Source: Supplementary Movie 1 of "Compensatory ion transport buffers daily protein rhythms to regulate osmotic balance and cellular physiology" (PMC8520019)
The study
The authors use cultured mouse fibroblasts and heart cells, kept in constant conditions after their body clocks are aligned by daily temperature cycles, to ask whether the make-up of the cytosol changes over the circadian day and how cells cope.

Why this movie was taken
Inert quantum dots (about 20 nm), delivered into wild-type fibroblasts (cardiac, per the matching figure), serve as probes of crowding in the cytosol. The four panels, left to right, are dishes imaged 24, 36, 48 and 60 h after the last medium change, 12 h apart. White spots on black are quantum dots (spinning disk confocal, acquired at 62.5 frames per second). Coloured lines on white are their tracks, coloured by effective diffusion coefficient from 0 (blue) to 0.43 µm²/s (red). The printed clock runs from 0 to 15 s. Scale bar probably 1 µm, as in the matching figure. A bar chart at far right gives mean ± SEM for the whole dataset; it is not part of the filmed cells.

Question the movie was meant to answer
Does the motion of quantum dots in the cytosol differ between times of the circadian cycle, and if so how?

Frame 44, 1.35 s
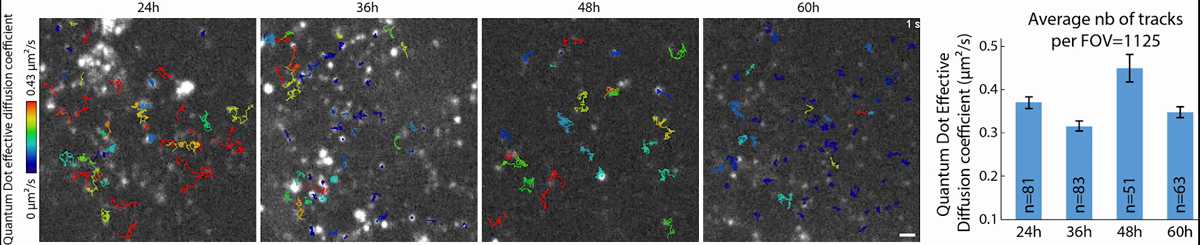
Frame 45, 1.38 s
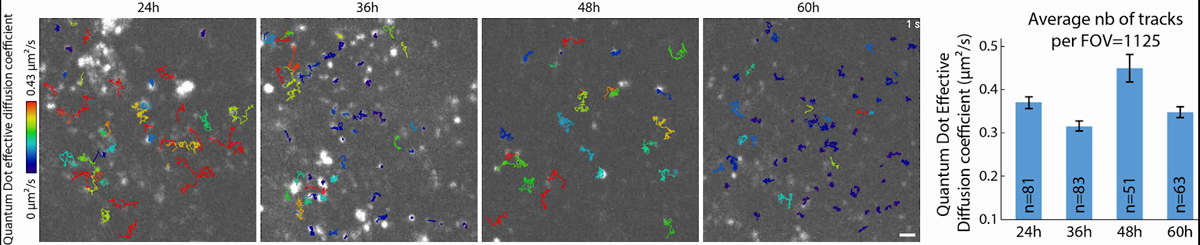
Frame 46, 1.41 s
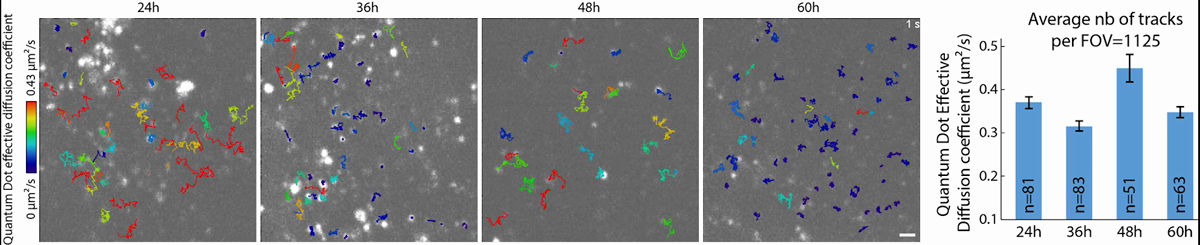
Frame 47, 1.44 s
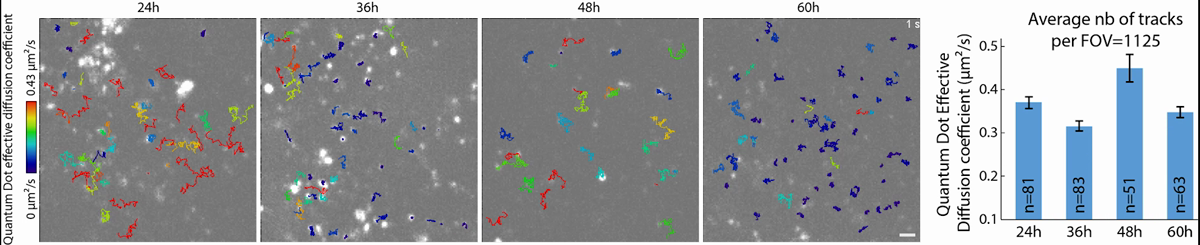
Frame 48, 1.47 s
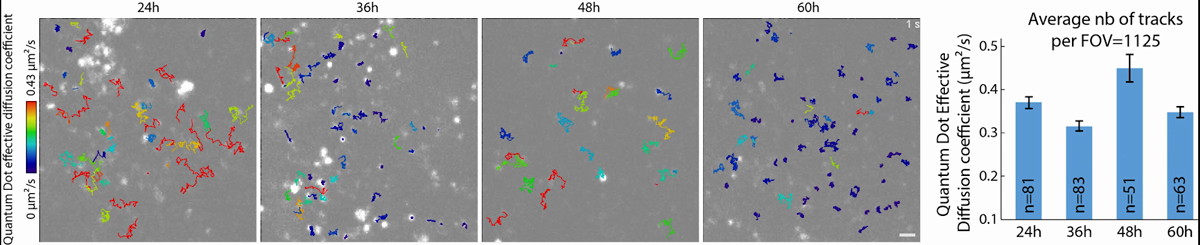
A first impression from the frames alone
The filmed 60 h cytosol is about four times slower than its dataset average, and all four patches fall below theirs. At 1.35 s the path-weighted displayed coefficients were about 0.27, 0.16, 0.22 and 0.08 µm²/s, against averages near 0.37, 0.31, 0.45 and 0.35. The contrast is over threefold between patches but only about 1.4-fold between averages. Clipping at 0.43 may explain part of the gap at 24 and 48 h, but not at 60 h, where few tracks approach the top of the scale and the slow majority persists to 15 s. Either mobility varies strongly within and between cells, or a fast minority carries the 60 h average. In that case phase could change the fraction of held probes as much as the viscosity felt by free ones.

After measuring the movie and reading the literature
Movie's bar chart disagrees with the published chart
The filmed 60 h cell looks over four times slower than its average partly because all four bars in the movie read about 2.4 times higher than the same bars in the printed figure; against the printed figure only the 60 h patch is clearly slow, about half its average.

Two tests this finding needs could not be run: unclipped per-track values for the filmed crops, and the source data behind the two sets of bars. With one crop per time point, no claim about circadian phase can be tested here.

Quantum dots drifting in the cytosol slow down when it is more crowded. The first reader saw that the filmed 60 h field is far slower than the bar beside it. The colours bear this out: ink-weighted means are 0.35, 0.20, 0.27 and 0.08 µm²/s at 1.35 s, against movie bars of 0.37, 0.31, 0.45 and 0.35. The 60 h gap is fourfold and lasts to 15 s. At 24 h half the ink is at the colour ceiling, so only three of the four shortfalls are secure.

But the bars are a doubtful yardstick. Fig. 1e, with the same numbers of fields, shows about 0.156, 0.132, 0.191 and 0.143. In 8 of 8 conditions over two movies the movie's bar is higher than the published one, by 2.3 to 3.0 times, and the referee's re-plot uses the lower values. Against Fig. 1e, only one of the four patches, 60 h, is clearly low.

Which chart the colours belong to is inferred. Medians over seven testable patches sit near the published values (ratio 0.91) and far under the movie bars (0.37). Component means are nearer the published values too (1.25 against 0.51). Ink-weighted means lie equally far from both (1.65 against 0.67). Track-size estimates fall below the colours at higher values, which does not favour the larger scale. The cause of the mismatch is unknown, and the uneven ratios argue against a single factor.

The 60 h patch stays slow on either chart: its component mean is 0.063 (0.043-0.088), about 0.44 of the published average, and its early median lies below the slowest published 60 h field. It is thus an extreme example, while Fig. 1e shows a different, visibly faster 60 h field.

Are those dots held? Only 4 of 30 slow long-lived tracks look stuck. The rest spread, but slow diffusion, cages of 0.2-0.3 µm and attachment to a slow carrier fit about equally well, so the mechanism is open.

Wide variation in probe mobility is already known from yeast nanoparticles and quantum dots in mammalian cells, and Fig. 1e plots the field spread. What remains is a caution: do not measure these patches against the bars printed in the movie.

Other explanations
(1) Heterogeneity within and between cells alone. Seen: published 60 h fields run about 0.055-0.28, and the 60 h crop is slow on both charts. Against as sole cause: cannot make two charts of the same n differ 2.4x. Contributor about 95%; sole cause about 10%.
(2) A fast minority carries the 60 h average. For: component mean/median is 3.2 at 60 h and 1.9 at 36 h, so a mean-based bar would be higher. Against: Methods describe a per-field median, and few fast tracks are in this crop. Not tested across fields; about 10%.
(3) Held probes, with a phase-dependent fraction. My earlier wording that slow dots are not held was too strong. Plainly stuck: only 4 of 30 slow long-lived 60 h components, 2 of 12 at 36 h, 1 of 3 at 24 h. The other 26 of 30 spread, but free diffusion near 0.01-0.02, 0.2-0.3 µm cages, and a dot stuck to a carrier moving 0.3 µm/s all give similar curves; the carrier curve (0.0041 to 0.016 µm²) is as close to the data (0.0041 to 0.016) as any. So being held on something slow is not excluded; a circadian change in it is untested. Methods filter immobile tracks from the average, but the stuck-like tracks drawn suggest the display may be less strict. About 10%.
(4) Clipping: relevant to 24 h and 175 mOsm, not 60 h.

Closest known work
Nearest: PMC10027447 (opened, passages): 40 nm GEMs in fission yeast vary 392-fold across tracks and 11-fold across cells. Same: wide spread of inert-probe mobility. Differs: yeast, other probe, no circadian phase.
PMC5940692 (opened, passages): single QDs in cultured mammalian cells, mobile and immobile states, too broad for one population. Differs: osmotic delivery, coatings.
PMC8520019 (source, opened): field spread and lower averages. PMC10665201 (opened, keyword search only): nothing used. PMC8613194 (opened): correction only.
What is left as new: only the disagreement between movie bars and published figures, a documentation point rather than biology.

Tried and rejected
RGB colour matching replaced by hue; they agree within about 0.02. Clipping rejected as cause at 60 h. Repeated frames: raw images change at every step, frames 1-44. Claim that slow 60 h dots are not held: withdrawn after larger cages and slow carriers were simulated. Claim that colours clearly fit the published scale: narrowed, since it depends on median versus ink weighting. Fig. 1e could not be decoded numerically; bar and point values there are read by eye.

